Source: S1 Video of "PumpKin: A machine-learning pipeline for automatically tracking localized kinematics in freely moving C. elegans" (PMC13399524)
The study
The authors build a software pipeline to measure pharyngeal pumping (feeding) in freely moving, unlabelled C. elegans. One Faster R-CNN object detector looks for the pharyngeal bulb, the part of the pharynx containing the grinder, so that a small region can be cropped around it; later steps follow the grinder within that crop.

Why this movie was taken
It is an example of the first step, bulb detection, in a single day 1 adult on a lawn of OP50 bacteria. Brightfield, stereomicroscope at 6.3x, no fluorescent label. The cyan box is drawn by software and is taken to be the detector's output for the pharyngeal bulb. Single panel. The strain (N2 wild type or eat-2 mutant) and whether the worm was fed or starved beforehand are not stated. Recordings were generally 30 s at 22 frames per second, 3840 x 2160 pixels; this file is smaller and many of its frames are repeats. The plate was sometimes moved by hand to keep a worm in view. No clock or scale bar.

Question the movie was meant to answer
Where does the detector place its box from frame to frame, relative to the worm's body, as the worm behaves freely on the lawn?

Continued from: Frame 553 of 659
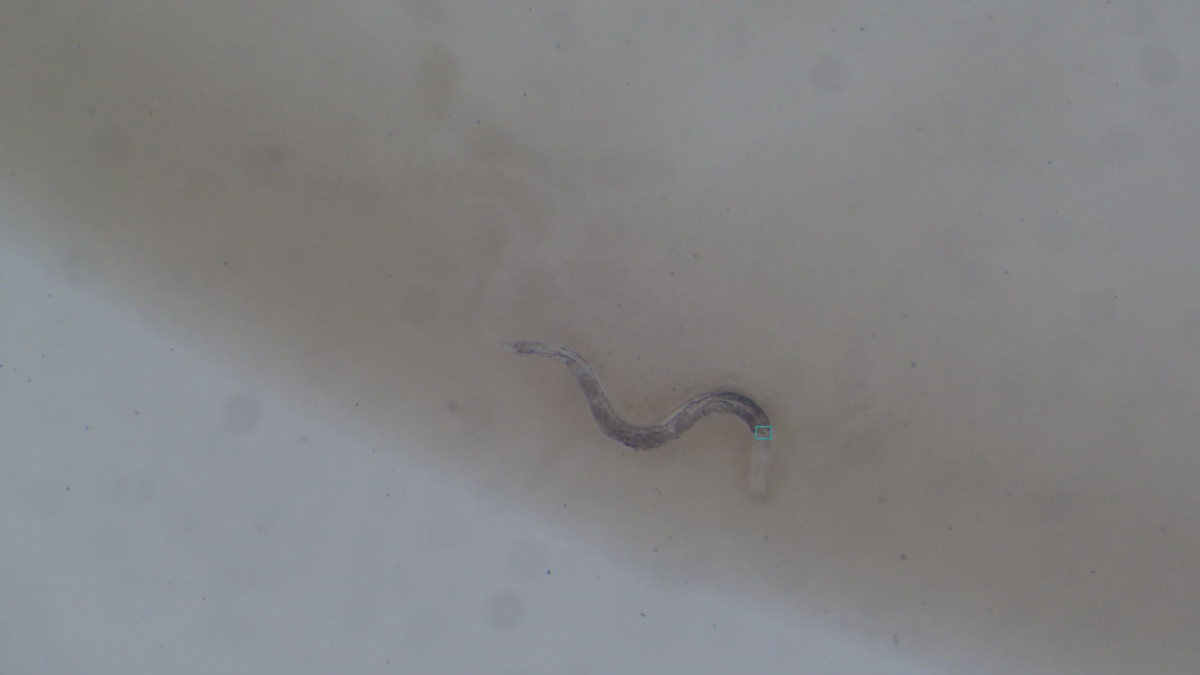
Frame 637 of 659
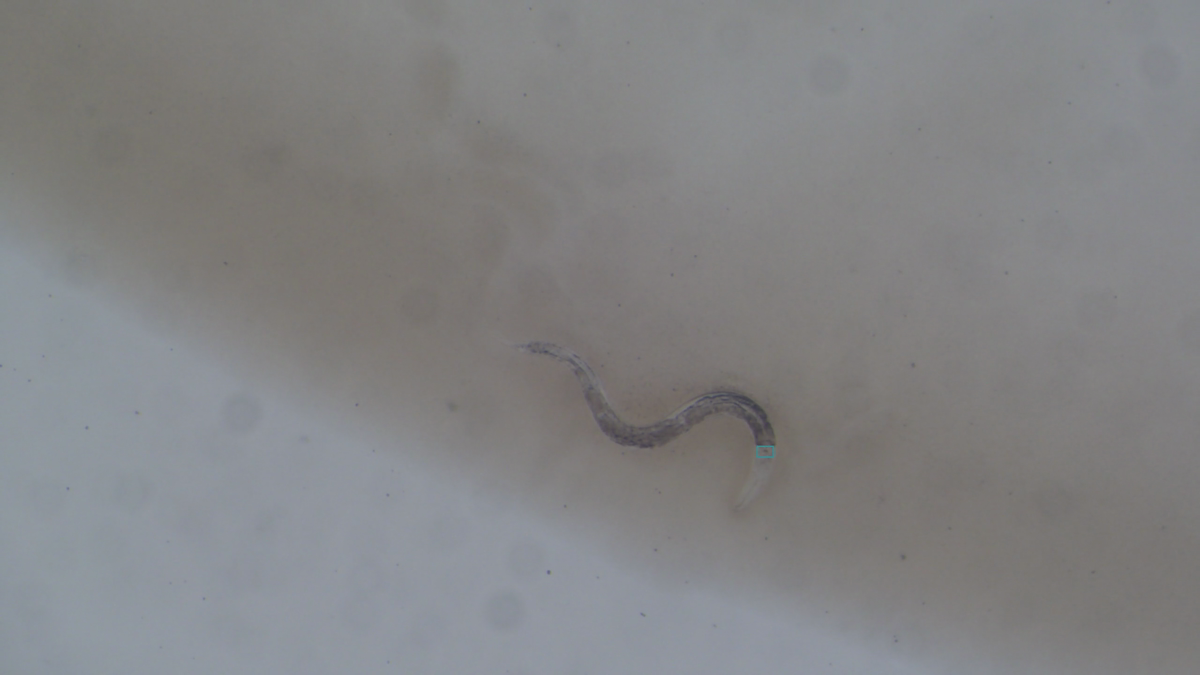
The worm slows to a creep and then almost parks, with no reversal visible. Neck and tail gain only about 4% of a body length over this longer run of frames. Nearly all of it comes before frame 595, and the trunk then barely moves to 637. Its bends stay fixed on the lawn, so the forward circuit is probably still weakly engaged, giving slow dwelling on food.

The head remains active. Its tip hooks inward near frames 565, 579 and 615 and straightens between these hooks, with the strongest at 579, then bends inward again by 637. These look like repeated foraging flicks, all toward the inner side of the crest behind the head, so none starts an opposite bend. The nose nears the lawn border but stays in food.

The detector lapses here for the first time in the frames checked. At 569–571 the grinder spot lies close against the dark intestine; at 571 there is no box at all, and at 573 the box sits forward and to one side, with the spot near its corner. By 575 the spot lies farther forward and the box is centred on it again. The backward shift could be a grinder stroke, since pharyngeal contraction pulls the grinder that way, but a single shift cannot give a pumping rate. Otherwise the box creeps forward with the head–intestine junction and ignores the flicks.

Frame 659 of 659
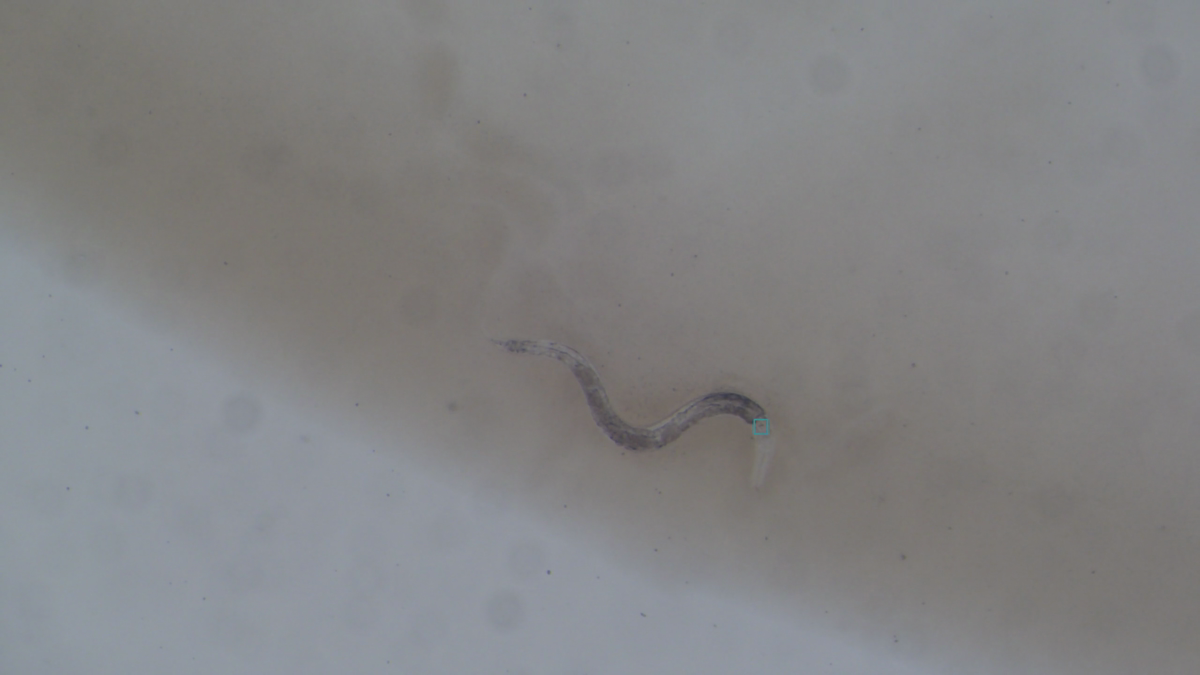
The worm abruptly reverses, ending its slow forward dwelling with one short backward burst. It eases back by frame 641, retreats fastest by 644 and slows by 648; the neck then slips slightly forward and the body stays almost parked to 659. Neck and tail each end about 5–6% of a body length behind, with the main bends nearly fixed on the lawn. The backward command circuit was probably engaged only briefly. In other work, a reversal is the commonest response when the head pokes out past a lawn edge (PMC10752585), but this nose was still in food, so the trigger remains unknown.

The head uncurls as it is drawn back and lies nearly straight by 652, so the bend deepening at frame 637 is undone.

The box retreats with the head–intestine junction through the burst, even at its fastest. Apart from the one missing box at 571 and the offset just after it, it has stayed there through both crawling directions and the head swings, which supports bulb detection. Its proportions still vary, and a pumping rhythm was never resolved.

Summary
*C. elegans* crawls by passing dorsoventral muscle bends along its body against the agar. Forward and backward motor circuits set the direction, while head muscles can act separately. This worm dwelt on food, shuttling along its own path. Taking 22 frames per second as nominal, it crawled haltingly forward about a third of a body length by frame 141 (about 6 s), with very brief reversals near frames 20 and 88. After a short reversal at 160–168 (about 7 s), it backed up in bouts from about frame 195 to 313 (9–14 s). A short forward run (about 319–343, 14–16 s) gave way to intermittent backing until frame 457 (about 21 s), broken by a slow forward drift of the front of the body. It then advanced again through frame 637 (about 29 s), before a quick reversal around frame 644. It ended less than a tenth of a body length ahead of its start. The pharynx lies in the pale head, its terminal bulb just ahead of the dark intestine. No pumping rhythm was resolved, so dwelling cannot be equated with eating.

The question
The movie answers this well. The detector places one box, about 4% of a body length wide, at the junction of pale head and dark intestine. Checking every second frame, the box is present in 329 of 330. The companion grinder-tracking clip comes from the same recording, and in all 310 checked frames where both marks exist the grinder lies inside this box, usually well under 1% of a body length from its centre. The two clips share an upstream step, since the grinder is searched for near the detected bulb, so this is agreement and not fully independent proof; the grinder spot is also visible by eye in many frames from early on. The box holds through forward crawling, reversals and nose flicks (for example frames 75–141), with no jump to tail or debris. The one lapse is at frame 571, with no box, followed by an off-centre box at 573, when the grinder spot lay close against the intestine. Box proportions vary without tracking bulb orientation. One worm on a stationary background is a mild test.

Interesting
1. The worm leaves its old path after reversing. Its first run turned into a new trough (frame 141), but by frame 659 the straightened head points more steeply toward the lawn border. This revises my suggestion of simple furrow re-entry: reversal may allow small reorientations. I am fairly sure of the divergence, not its cause. Compare exit angles after many reversals, with and without ablation of head motor neurons.

2. The detector's only missing box coincides with a backward shift of the grinder spot (frames 569–573). If contraction changes how the bulb looks, detection could fail in step with pumping and bias the count. One event cannot show this. Compare missed boxes with hand-scored grinder strokes across many recordings.

3. The head flicks about twice a second while the trunk creeps or nearly pauses (frames 75–141, and again at 565–615). Foraging may therefore continue without crawling, perhaps sampling or gathering food. I am confident of the dissociation, not its function. Record pumping at higher magnification alongside head movement, with RMD or IL1 silenced.

